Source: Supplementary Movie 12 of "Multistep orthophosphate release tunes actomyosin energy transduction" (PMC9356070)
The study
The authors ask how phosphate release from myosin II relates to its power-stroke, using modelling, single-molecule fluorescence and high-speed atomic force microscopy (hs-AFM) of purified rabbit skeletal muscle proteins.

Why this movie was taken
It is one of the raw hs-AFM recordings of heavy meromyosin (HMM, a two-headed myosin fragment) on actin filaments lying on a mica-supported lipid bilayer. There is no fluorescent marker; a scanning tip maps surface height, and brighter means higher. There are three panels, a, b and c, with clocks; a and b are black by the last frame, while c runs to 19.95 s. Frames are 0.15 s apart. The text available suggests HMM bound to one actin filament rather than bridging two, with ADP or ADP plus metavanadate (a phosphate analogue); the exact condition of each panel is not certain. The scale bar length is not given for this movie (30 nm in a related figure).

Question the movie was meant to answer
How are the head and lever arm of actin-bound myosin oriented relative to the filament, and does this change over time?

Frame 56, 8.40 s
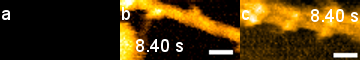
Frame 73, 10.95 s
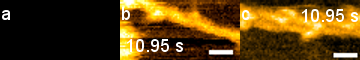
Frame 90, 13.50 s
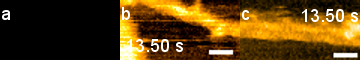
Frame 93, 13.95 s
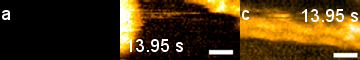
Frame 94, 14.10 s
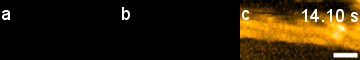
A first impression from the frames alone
One HMM-like knob moves back and forth among three reused, evenly spaced sites on actin. Frames: the knob stands beside the bilayer object through frame 57, near the third site at frames 61-68, at the first again at 73-76, opposite the side bulge at 80-83, and at the third again at 90-91. The side bulge barely moves along the axis until about frame 93, so lengthwise drift does not explain it. Knowledge: muscle myosin II is not processive, and equivalently facing actin subunits recur along the helix. Inference: a weakly held HMM releases and rebinds locally at preferred sites, which would be short-range search rather than stepping. Successive molecules or tip pushing remain possible.

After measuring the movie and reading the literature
Muscle myosin knob hops between actin repeats
On one actin filament in one recording, a myosin-sized knob disappeared from one spot and was seen in the next scan or two at another spot about 40 or 80 nanometres away, five times, always at one of three evenly spaced places; whether it is one molecule, and whether the scanning tip knocked it, was not tested.

What was not tested comes first: neither the identity of the molecule nor the cause of release can be settled from this file.

What is seen is solid for one filament. In panel b of Movie 12 (2 uM MgADP), I straightened the filament and measured the lower-edge knob against a bulge on the opposite edge. The knob sits at -48, -8 or +34 nm. In 35 of 38 frames it lies within 8 nm of one of these places, and seven dwell episodes fit a 41.5 nm lattice better than any of 2000 random sets. Five of five moves empty one site and fill another, four with no empty frame and one with a single streaked frame between. One move covers 80 nm. No frame of 68 shows two of the three sites filled. Axial drift is excluded until frame 91; I dropped frames 92-93.

The spacing itself is ordinary. A surface-held filament exposes the same side once per half turn of its helix. Fixed knobs on panel a lie mostly 35-39 nm apart, those in panel c 36-48 nm, and published AFM gives about 36 nm. The slightly larger value here may be scan calibration, which I could not check.

That one molecule hops is an inference. Free HMM was rinsed away and each loss is followed promptly by a gain. Against it, the side bulge itself arrives at frame 54 and another knob lies near the right edge, so replacement keeps about 0.25.

Release is also unexplained. HMM in ADP without ATP should hold firmly, which makes tip contact plausible. One frame, 61, shows a sharply cut knob, and frames 71-72 are badly disturbed. Yet only one hop of five carries a cut knob, frames 86-87 are not cut by that measure, and disturbance (p=0.69, 0.44) and filament shift (p=0.21) are not raised at hops. These small tests neither convict nor clear the tip. Four hops go right and one left, and the scan direction is unknown. The first reader's 'weakly held, short-range search' is therefore possible, not shown. Processive stepping is not supported.

It does not repeat. None of seven panel-a sites moved, Movie 10 panel 3 is static, Movie 16 is unreadable, and panel c gives one ambiguous case.

The authors warned that heads on one filament may detach and change position; the figures opened show angles and still images, not hops. This is one well-measured example of an anticipated event.

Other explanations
1. Different molecules in turn at the same accessible sites: about 0.25. For: a new bulge at frame 54; neighbouring knob; authors warn of this. Against: 0 of 68 double occupancy; 5 of 5 quick hand-overs; rinsed sample. A numerical arrival rate could not be measured.
2. Pure tip dragging between sites: included in the tip-assisted 0.40. For: streaks at 61, 86, 87; 4 of 5 hops rightward. Against: one 80 nm leftward hop and a return at 88; stops on a lattice. Scan direction is not given, so direction cannot decide (4 versus 1 is compatible with no bias).
3. Head exchange within one anchored HMM, or the tail stuck to the bilayer restricting the range: about 0.07. A faint strand at site 1 to the left object is visible, not traced at sites 2 and 3.
4. Drift or stage move: below 0.02. Real field shifts occur (frames 22-24, 61-63, 71-73, 91-93), but bulge registration removes them.
5. Debris carried by the tip: below 0.03.

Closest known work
Nearest opened: PMC6881340 (passages). Same: myosin II heads on actin at ~36 nm intervals by AFM; a tethered head diffuses, binds weakly and rebinds. Differs: S1 on DNA origami, ATP present, search range set by the linker. Left as new: one recorded example of a knob of two-headed HMM size changing among three crossovers, up to 80 nm, in ADP without added ATP.
PMC9356070 (source, opened): states that position change may occur; does not show it.
PMC4256461 (passages): review; walking myosin V by hs-AFM, and cited biased diffusion of one-headed myosin II and V in ~5.5 nm substeps. Differs in motor and step.
PMC9610768 (passages): Rng2 lowers actin affinity of myosin II-ADP; no hopping in what I read.
PMC5071871, PMC5983842: abstracts only.
Optical-trap target-zone mapping at ~36 nm is a memory, not found in searches or opened.

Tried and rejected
- Axial drift: rejected by bulge registration.
- Repeated frames: no identical pair; top correlation 0.97 between neighbouring static frames.
- Streak test around hops: negative, p=0.69 and 0.44; it does pick frames 71-72 as the worst, so it can see disturbance, but not one-line contacts.
- Filament shift at hops: negative, p=0.21.
- Cut-knob test: positive at frame 61 only.
- Panel c changes at frames 66-76: mixed with field shift, not counted.
- Frames 92-93 dropped as hops: no reference.
- The occupancy threshold misses frames 24, 29 and 34, which do have a site-1 peak.
- First analysis run failed on a missing library.

